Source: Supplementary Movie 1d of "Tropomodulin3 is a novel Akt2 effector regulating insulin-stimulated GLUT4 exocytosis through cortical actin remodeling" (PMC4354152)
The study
The authors use cultured mouse 3T3-L1 adipocytes to test how insulin signalling through the kinase Akt2 acts on actin near the plasma membrane, and how this relates to delivery of the glucose transporter GLUT4 to the cell surface.

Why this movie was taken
It is a drug control for the live actin imaging. An adipocyte of the control group ("Scr", presumably scrambled shRNA) expresses Lifeact-tdTomato (red), a marker of F-actin. The same cell was first filmed in Latrunculin B, an inhibitor of actin filament formation (Movie 1c); after refocusing, insulin was added and this movie was recorded. Single panel, live TIRF microscopy, showing only about the first 200 nm above the coverslip. The caption gives 30 min at 15 s intervals; the Methods put insulin addition at time zero. The file has more frames than this implies (601, about 172 distinct), so time per file frame is unsure. No clock or scale bar is visible in the frames supplied; doses are not stated for this movie.

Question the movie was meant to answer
In a cell already treated with Latrunculin B, does the F-actin signal near the membrane change after insulin is added, and if so how and where?

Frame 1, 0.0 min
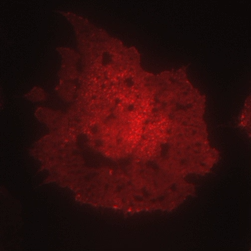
The system is the cortex of a fat cell: the thin actin layer under the plasma membrane, where GLUT4 vesicles arrive, dock and fuse. In adipocytes, insulin acts through PI3K and Akt2 to release stored GLUT4 vesicles toward the surface, and it also remodels cortical actin, which is thought to help their delivery. New filaments require free actin monomers. Latrunculin B sequesters these, so filaments that turn over are not replaced. The experiment asks whether insulin can still build actin near the membrane under that block.

At this starting point the adipocyte is spread and attached, but the drug has already remade its cortex. In the preceding film of the same cell in Latrunculin B, a fine network of Lifeact-marked fibres was present at first, thinned away over roughly 12 min, and gave way in the second half to fine puncta and bright marginal foci. The puncta now crowded beneath the cell centre are therefore mostly products of the drug period, probably small actin aggregates or clusters of short filaments, and not remnants of the basal network. The haze between them may include Lifeact that is free or bound to monomers, so brightness alone is not F-actin. Rounded gaps probably mark lipid droplets, or membrane lifted beyond TIRF reach. The notched outline was already there when the drug film began and its area is essentially unchanged, so losing the network did not make this cell retract. The neighbouring cell did draw back during the drug, leaving a faint strand behind. Any insulin response must be judged against this baseline.

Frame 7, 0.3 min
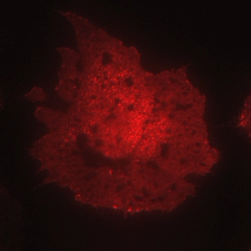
The cortex has not visibly reorganised in these first seconds. The adipocyte keeps the same outline, notches and droplet-like gaps, and the marginal Lifeact foci stay in place, so the cell is neither spreading nor retracting measurably. No ruffles, fibres or new filament patches appear.

Lifeact signal beneath the cell centre is about 9% brighter in the latest frame, but the thin periphery, the margin and the neighbouring cell rise with it, and the puncta become no more numerous. A small change in focus or TIRF illumination would do this in both cells at once, so I would not count it as actin assembly.

The quiet is not yet evidence that Latrunculin B blocks the response. In adipocytes, receptor and PI3K signalling to Akt usually takes tens of seconds to a few minutes to build, and actin remodelling follows. The foci hold their places, but since they formed during the drug treatment that preceded this film, their steadiness describes drug-made structures and not the adhesions or cortex of an untreated cell.

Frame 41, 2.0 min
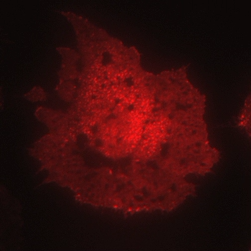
Two minutes in, the adipocyte has built no new actin structure that I can identify. Its outline, notches and droplet-like gaps hold, and no ruffles, fibres or continuous mesh form. The Lifeact puncta beneath the cell centre shimmer in fine detail while their pattern stays put, so the clusters are anchored even if they exchange some actin.

The signal ends about 7% brighter beneath the centre, but the thin periphery, the margin and the neighbouring cell step up by nearly the same fraction at the same moment. Two cells gaining cortical F-actin in one step is unlikely, so a focus or illumination change is the better reading. One focus on the margin facing the neighbouring cell looks more compact and brighter, too isolated to count as a response.

In adipocytes, Akt is often substantially activated by about this time. The quiet still says little about the drug: in this study's film of an insulin-stimulated cell without Latrunculin B, the margin has not brightened at two minutes either.

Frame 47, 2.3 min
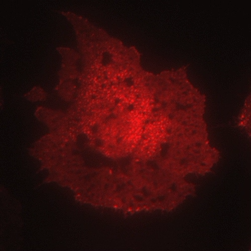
The adipocyte's cortex is holding steady, with no sign that insulin has started building filaments. The Lifeact haze beneath the cell is now slightly dimmer, at the centre and in the thinner surrounding region alike, so the small brightening noted at 2.0 min has not carried on. A loss this quick and cell-wide fits a shift in focus or TIRF illumination better than actin disassembly, and it weakens the idea of an early gain in cortical F-actin.

The puncta keep the same crowded arrangement around the same droplet-like gaps, and the marginal foci stay in place, as do those in the neighbouring cell. The fast-cycling network had already gone before insulin arrived, and the puncta replaced it while monomers were held by the drug. They are probably actin gathered into stable clusters, or Lifeact on something other than dynamic filaments. Several more minutes without growth would be needed to argue that the response is blocked.

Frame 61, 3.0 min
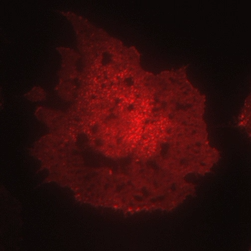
The adipocyte still shows no insulin-driven actin assembly. Lifeact signal falls by about 7% beneath the cell centre and by nearly the same fraction in the thin periphery and along the margin, with the neighbouring cell dimming too. The puncta lose brightness together with the haze around them, so they neither stand out more nor multiply, grow or join into a mesh. A fall shared this evenly between regions and cells fits illumination, focus or bleaching better than loss of fine actin in one part of the cortex, and it is in any case not a gain in F-actin.

The margin and its foci hold, with no ruffles or protrusions. A few droplet-like gaps in the thin region near the margin look somewhat larger or more distinct, perhaps because droplets shift or small membrane patches lift away from the coverslip, but the change is near the limit of detection.

Steady puncta without new growth are consistent with Latrunculin B limiting the monomer supply, though at three minutes an insulin response without the drug would itself be only beginning, and signalling is not measured here.

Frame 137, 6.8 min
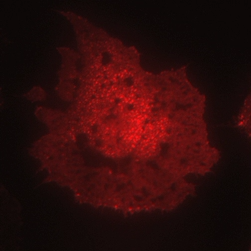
By almost seven minutes the adipocyte still has no visible insulin-driven actin mesh or ruffle, and now that quiet begins to mean something. In this study's film of an insulin-stimulated cell without Latrunculin B, the margin has brightened by about half by this time and carries bright actin bands; here the margin is no brighter than at 3.0 min and does not advance.

The cortex is not frozen. A small focus in the thin region below the cell centre shrinks and weakens against its surroundings, while its neighbours on the margin persist, which suggests local filament loss or dispersal of a cluster. On the opposite flank from the neighbouring cell, a new Lifeact focus starts to stand out in the thin periphery. One cluster fading as another appears suggests that actin is still being redistributed between sites, as it was during the drug treatment before insulin.

Central brightness wavers without a lasting rise, and the crowded puncta keep their pattern. The missing margin response strengthens the case that Latrunculin B limits assembly by holding monomers, although this movie cannot show whether Akt2 signalling is intact.

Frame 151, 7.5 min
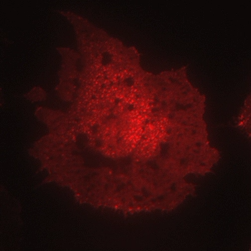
The adipocyte adds no net cortical actin in this short interval. The Lifeact puncta beneath the cell centre keep the same crowded field around the same droplet-like gaps; they flicker in fine detail but do not link into fibres, and the margin neither ruffles nor retracts. Overall signal drops by about 7%, equally in centre, periphery and margin, as a focus or illumination change would make it.

The small focus below the cell centre remains, reduced to a compact spot, and the new focus in the thin periphery on the far flank also persists, so neither change at 6.8 min was a momentary flicker. One focus on the margin facing the neighbouring cell looks slightly more compact, but this is too local and too close to normal flicker to count as a response.

Puncta that keep their places from minute to minute are probably anchored clusters that turn over slowly, or exchange subunits without net growth; Lifeact brightness cannot separate these. The cortex still fits a monomer-limited state, though a weak or delayed insulin response remains possible, especially as the time scale is uncertain.

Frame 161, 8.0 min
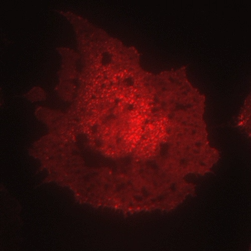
The adipocyte's cortex still shows no insulin-driven filament assembly that I can identify. Lifeact signal beneath the cell centre ends about 8% brighter, but the thin periphery, the margin and the neighbouring cell each gain about 6 to 7% in the same step. The puncta neither multiply nor join into fibres. A rise shared by two cells is better explained by focus or illumination than by filament gain in existing puncta, or by one cell's membrane settling toward the coverslip.

The margin focus that looked more compact at 7.5 min is now slightly fainter, which supports treating it as flicker. The larger foci, the newer focus on the far flank and the droplet-like gaps otherwise persist, and the edge neither ruffles nor retracts. The clusters made under the drug are holding together while Latrunculin B keeps monomers back, but half a minute of quiet adds only modestly to that case.

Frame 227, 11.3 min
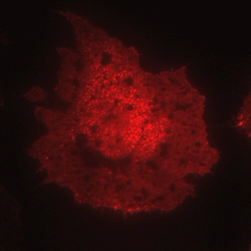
The adipocyte's cortex still lacks a recognisable insulin-driven actin structure at about eleven minutes. Lifeact signal ends some 5% brighter in one step, by the same fraction beneath the cell centre, in the thin periphery and along the margin, and the neighbouring cell's bright focus strengthens too. The puncta brighten with the haze and stand out as much as before. A change this uniform across two cells favours focus or TIRF illumination over a diffuse gain in fine filaments.

One local gain is real: the focus that appeared in the thin periphery on the far flank now shines about one and a half times as bright as the thin region around it, while the small focus below the cell centre has weakened further. Actin seems to be moving between clusters, slowly and at single sites.

In untreated 3T3-L1 adipocytes, GLUT4 signal near the membrane reaches half its insulin-stimulated rise in about 6 min (PMC3423385), and this study's insulin-stimulated cell without the drug has by now brightened its margin by nearly half. The margin here has not. If signalling is intact, the missing step is probably filament growth, with Latrunculin B holding monomers back, but neither Akt2 nor GLUT4 is reported in this movie.

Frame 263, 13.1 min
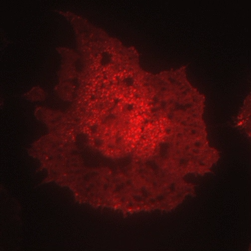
The adipocyte's puncta become more distinct in this interval, while overall Lifeact brightness slips back by about 6% in all regions. Beneath the cell centre the puncta gain roughly a tenth in contrast against the haze since 11.3 min, and in the thin periphery more small spots can be told apart. Brightness and contrast part company here, so the change is not simply the uniform wavering seen before. Actin could be drawing out of the haze into clusters, continuing the condensation that began under Latrunculin B before insulin; a slightly better focus could add to the effect.

Such condensation needs no new filament mass. The puncta keep their crowded territory and do not link into a mesh. A few look ring-like. In 3T3-L1 adipocytes, F-actin is known to line clusters of caveolae, and some rings could be actin gathered there; actin or cytoplasm around tiny droplets, or simple defocus, could look the same.

The margin and its foci hold without ruffling. Thirteen minutes without a margin band or mesh still fits Latrunculin B limiting the monomer supply.

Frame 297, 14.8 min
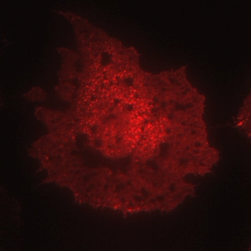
The adipocyte's cortex still shows no net actin assembly, and its Lifeact signal ends about 5 to 7% lower, in the central puncta, the haze and the periphery alike. The puncta keep their pattern around the same droplet-like gaps without joining into fibres, and the margin neither ruffles nor advances. They hold the sharper contrast reached at 13.1 min, so the dimming is shared by puncta and haze, as bleaching, focus or illumination would make it. It is the opposite of an insulin-driven gain.

A faint thin strand joins the adipocyte's margin to the neighbouring cell's bright focus. It is most likely a retraction fibre: in the preceding drug film the neighbour's edge stood closer to the adipocyte, and the strand was left as that edge drew back. It is therefore older than this recording, and not insulin-driven outgrowth. Where it meets the neighbour, the main focus stays bright while a smaller patch beside it dims, continuing a slow shift of Lifeact signal toward the one focus in line with the strand.

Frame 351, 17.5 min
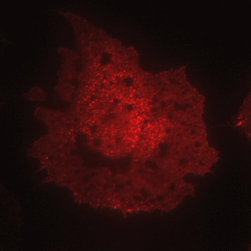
The adipocyte has built no mesh, fibre or ruffle by 17.5 min, but single clusters keep gaining. The largest focus on the margin furthest from the tapered tip grows about a tenth brighter relative to the thin periphery and slightly longer along the edge, and the focus on the far flank also strengthens a little. Both stay put, and the edge does not move with them, so this looks like actin collecting at existing sites, not a protrusive response.

Overall Lifeact signal drops another 6 to 7%, in all regions of this cell and in its neighbour, which fits bleaching or a focus change. The puncta beneath the centre hold their pattern and contrast around the same droplet-like gaps, and slightly more small spots can be told apart in the periphery.

The retraction fibre to the neighbouring cell remains, about as distinct as before, and the neighbour's smaller patch is still just visible beside its main focus. An insulin response that was merely delayed is becoming less likely. The clusters are probably long-lived, with Latrunculin B still limiting the monomers needed for a network.

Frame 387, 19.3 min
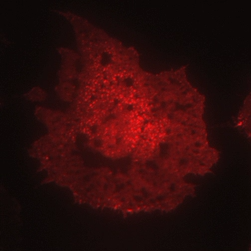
The adipocyte still has no insulin-driven mesh or ruffle at about 19 min. Lifeact signal ends 7% brighter beneath the cell centre in the last step, with the thin periphery and margin up by nearly as much, while the contrast of puncta against haze stays the same. Puncta and haze have risen together, which fits a change in focus or illumination better than filament growth confined to the puncta, although a weak diffuse gain cannot be excluded.

The focus on the margin furthest from the tapered tip keeps the brighter, slightly longer form it has been taking on, and the focus in the thin periphery on the far flank strengthens further. The edge does not advance or ruffle with them, so they look like clusters still collecting actin locally. Cluster growth of this kind also occurred in the drug before insulin, so neither is evidence of an insulin response. The droplet-like gaps and the crowded central pattern persist, and Latrunculin B remains the likely reason that no network forms.

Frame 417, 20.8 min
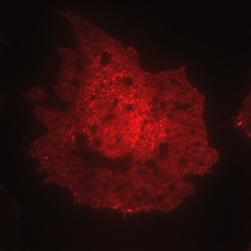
The adipocyte's thin periphery becomes more granular here, the clearest slow change so far in its cortex. Small Lifeact spots outside the central field stand out more and about a tenth more of them can be told apart than at 19.3 min. They stay separate, without fibres, a mesh or ruffling.

Overall signal also rises, by about 9% beneath the centre and 8% in the periphery, while the neighbouring cell stays level. Field-wide illumination therefore explains this rise poorly. Basal membrane settling across the adipocyte, or a tilt in focus, would bring more Lifeact into TIRF reach; so would a weak gain in fine filaments, if it lasts. Sharper spots on top of a rising haze suggest that some actin is also gathering into clusters.

The margin focus that grew earlier keeps its brightness and length, so that was a lasting local gain. The edge neither advances nor ruffles, still consistent with Latrunculin B limiting monomers: actin may be condensing at scattered sites without the supply to build a network.

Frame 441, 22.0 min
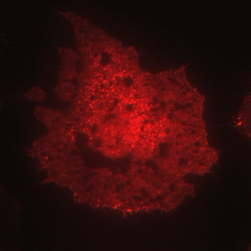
The adipocyte's Lifeact signal climbs by a further 7%, beneath the centre, in the thin periphery and along the margin alike, and the periphery stays more granular than before 19 min. The neighbouring cell does not follow, so something in the adipocyte or its focus has changed and a weak, late gain in cortical actin deserves a little more weight. Against it, the brightness only returns to the level of 2.0 min, and the cell has built no fibres, mesh or ruffles: the central puncta hold their pattern and contrast around the same droplet-like gaps. Basal membrane settling, or a slow focus change, remains the simpler explanation for the brightness. The extra granularity is better explained by actin gathering into small clusters.

In the neighbouring cell, the main focus stays compact and a small patch beside it brightens slightly. A faint dark line in the adipocyte's thin periphery roughly continues the retraction fibre; the fibre may run beneath the cell and lift its membrane slightly, but this is tentative. Latrunculin B still appears to prevent any organised actin response.

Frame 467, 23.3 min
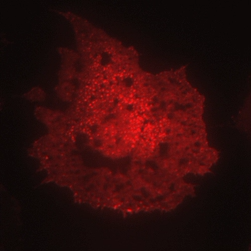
The neighbouring cell probably loses its grip on the coverslip here. Its main Lifeact focus is still bright at 22.6 min, shrinks to a few small puncta by 22.9 min, and is gone by 23.1 min, leaving a faint, smooth glow over roughly the same area at about half the former signal. The adipocyte stays in focus, so this is local. Adhesion failure that lifts the edge beyond TIRF reach explains the loss of focus and membrane signal together better than filament disassembly alone. Two faint puncta remain near the former margin, either still on the cell or left on the glass. This cell was already drawing back in Latrunculin B before insulin was added, so the release probably completes a drug-induced retraction; nothing ties it to insulin.

The retraction fibre outlasts the focus and is only slightly fainter at 23.3 min, so it did not snap with the anchor. The dark line in the adipocyte's periphery becomes less distinct, which fits a fibre slackening, though tentatively.

The adipocyte's edge does not recoil. Its signal ends about 7% lower at centre and periphery without forming fibres or ruffles, which weakens a late gain in total actin, but the granular periphery remains.

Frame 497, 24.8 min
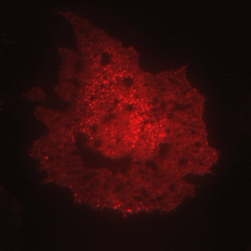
The neighbouring cell all but finishes withdrawing from the TIRF layer. The smooth Lifeact glow left after its focus vanished falls by about half every 0.6 min: it is plain at 23.6 min, faint by 24.1 min, and only a trace by 24.8 min. Its marginal focus went first and abruptly, and the remaining signal then faded steadily. That order fits an anchorage failing and the unsupported edge then lifting or retracting, better than filament loss in a cell that stays put. The retraction fibre disappears at about 23.5 min, and the two faint puncta near the former margin go with the glow, so both were probably still attached to the departing cell.

The adipocyte keeps its margin and edge foci, so its own adhesions hold. Its overall signal ends about 7% weaker, so the brightening of 20.8 to 22.0 min has not lasted, which favours focus or membrane height over a late gain in total actin. The finer grain of its thin periphery does last, with small Lifeact spots still standing out. Actin has probably stayed gathered in those clusters, while Latrunculin B still appears to prevent a network.

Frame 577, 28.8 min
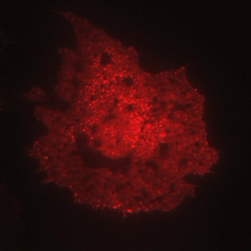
The adipocyte still has no fibres, mesh or ruffles almost 29 min after insulin. Lifeact signal ends about 6% fuller beneath the centre and in the thin periphery alike, with puncta and haze rising together around the same droplet-like gaps. This resembles the earlier rises that did not last, so a small change in focus or membrane height explains it better than late filament growth.

The cortex is nevertheless not the one that met insulin. The thin periphery keeps the finer grain it gained around 20 min, the focus on the far flank shines about twice as bright as the thin region around it, and the largest margin focus stays brighter than at the start. The edge neither advances nor recoils, so the neighbour's release has not spread to this cell.

The recording argues against an organised insulin-driven gain in cortical F-actin under the drug. In this study's insulin-stimulated cell without Latrunculin B, the margin has roughly doubled in brightness by this time and a mesh has formed. Limited monomer supply is the likely reason for the difference, but Akt2 activity and GLUT4 delivery remain unmeasured here.

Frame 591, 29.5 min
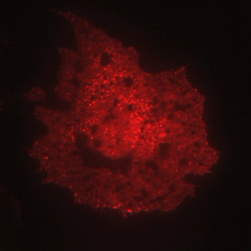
The adipocyte still shows no insulin-driven mesh, fibre or ruffle. Lifeact signal falls back by 1 to 2%, too little to read as a change in actin. Individual puncta and short rows of them can be followed around the same droplet-like gaps, with changes no larger than frame-to-frame flicker. Their persistence suggests anchored clusters that turn over slowly, or exchange subunits without net growth.

The margin and its brightest foci hold without ruffling, advance or recoil, so the cell's remaining attachments still hold. The thin periphery keeps its finer grain.

By about half an hour, a merely delayed organised response looks unlikely. Latrunculin B withholding monomers remains the probable cause, but this movie alone cannot exclude weak insulin signalling in this cell, and it does not show whether GLUT4 reached the surface.

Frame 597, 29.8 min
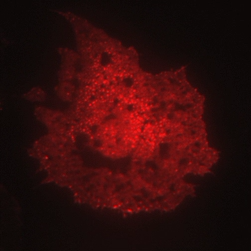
The adipocyte's cortex is unchanged in structure over these last seconds, with no sign that insulin has overcome the Latrunculin B block. Lifeact signal holds level to 29.6 min, then steps up by about 7% by 29.8 min, in the centre, the thin periphery and the margin alike. The cell-free background brightens by a similar fraction in the same step, which points to illumination or focus and not to actin. Puncta and haze rise together and keep their pattern around the same droplet-like gaps, without new fibres or mesh.

Actin can assemble within seconds, so speed alone does not rule out filament growth, but assembly in the cortex would not brighten the empty glass beside it. The step says how little such wavering reveals about F-actin. The clusters probably remain anchored and slow to turn over while monomers stay limiting.

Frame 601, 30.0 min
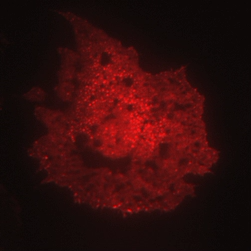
The adipocyte's cortex finishes without a recognisable insulin-driven actin structure, but not as it began. The Lifeact rise at 29.8 min partly reverses within seconds, by about 3% at centre and periphery alike, while the puncta hold their pattern around the same droplet-like gaps; focus or illumination explains that best. The margin foci persist, and the edge neither ruffles, advances nor recoils.

Over the whole recording the cell reorganises slowly within an unchanged outline. Puncta beneath the centre have gained about a fifth in contrast, the thin periphery has become more granular with roughly 40% more distinct spots, a new focus has grown on the far flank, and a focus below the cell centre has largely faded. Clustering of this kind was already under way in Latrunculin B before insulin, so insulin need not be its cause.

The absence of a mesh or margin band fits Latrunculin B withholding the monomers that insulin-stimulated assembly would need. A weak diffuse gain could still hide in the wavering, and without measures of Akt2 activity or GLUT4 delivery, the movie cannot show whether upstream signalling was intact.

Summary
In adipocytes, insulin acts through PI3K and Akt2 to send GLUT4 vesicles to the surface and remodel cortical actin; new filaments need free monomers, which Latrunculin B sequesters. In the preceding drug film this cell lost a fine fibre network and formed puncta and marginal foci, so the punctate cortex at 0 min was made under the drug. Through 30 min after insulin it built no mesh, fibres or ruffles, and its outline and larger gaps persisted. Brightness wavered by about 10 to 15% around its mean, mostly in steps shared with the neighbouring cell. The rise from 17.5 to 22.0 min was not shared, but only regained the 2.0 min level and then fell back. Slow changes did last: puncta gained about a fifth in contrast, mostly from 11 to 22 min, the thin periphery gained roughly 40% more distinct spots, a focus grew on the far flank from about 6 min, and one below the centre faded. The neighbouring cell lost its marginal focus at 22.6 to 23.1 min and faded from the TIRF layer by about 25.4 min.

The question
Largely answered for this cell. After insulin, the Latrunculin B-treated adipocyte shows no organised F-actin response near the membrane. In the study's film of an insulin-stimulated cell without the drug, the margin brightened by about half by 7 min and doubled by about 21 min, with bright bands and a mesh; the unstimulated control stayed roughly level. Here the margin ended within about 5% of its start. "No change" would be too strong, because signal slowly gathered into puncta and foci. That clustering began in the drug before insulin, so it cannot be credited to insulin; slight focus improvement may add to it. Blocked assembly is the probable reading, but there is one cell per condition, no time-matched drug-only film, and Akt2 activity and GLUT4 are unmeasured.

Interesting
1. The neighbour drew back in the drug film, leaving a retraction fibre. Its two similar foci at 0 min shift to one dominant focus in line with the fibre by 14.8 min, with fainter patches beside it; the cell then releases, and the fibre vanishes at about 23.5 min. Load may have concentrated on a last anchor. The release is clear, the mechanism a guess. Test: image paxillin with Lifeact, measure traction, and compare drug with and without insulin.

2. Puncta appear after the fibre network is lost in Latrunculin B and become more distinct, some ring-like at 13.1 min. They are probably drug-induced actin aggregates, or actin gathered around caveola clusters. That they formed under the drug is clear; their identity is not. Test: co-image caveolin-1, clathrin and a membrane marker; use FRAP to measure turnover and phalloidin to confirm filaments.

3. The thin periphery becomes granular, most clearly from 19 to 22 min, and stays so when overall brightness falls. Some foci grow while others fade, which suggests redistribution more than net gain; I have low confidence in added F-actin. Test: ratio Lifeact to a membrane dye under focus lock, with a vehicle control replacing insulin.

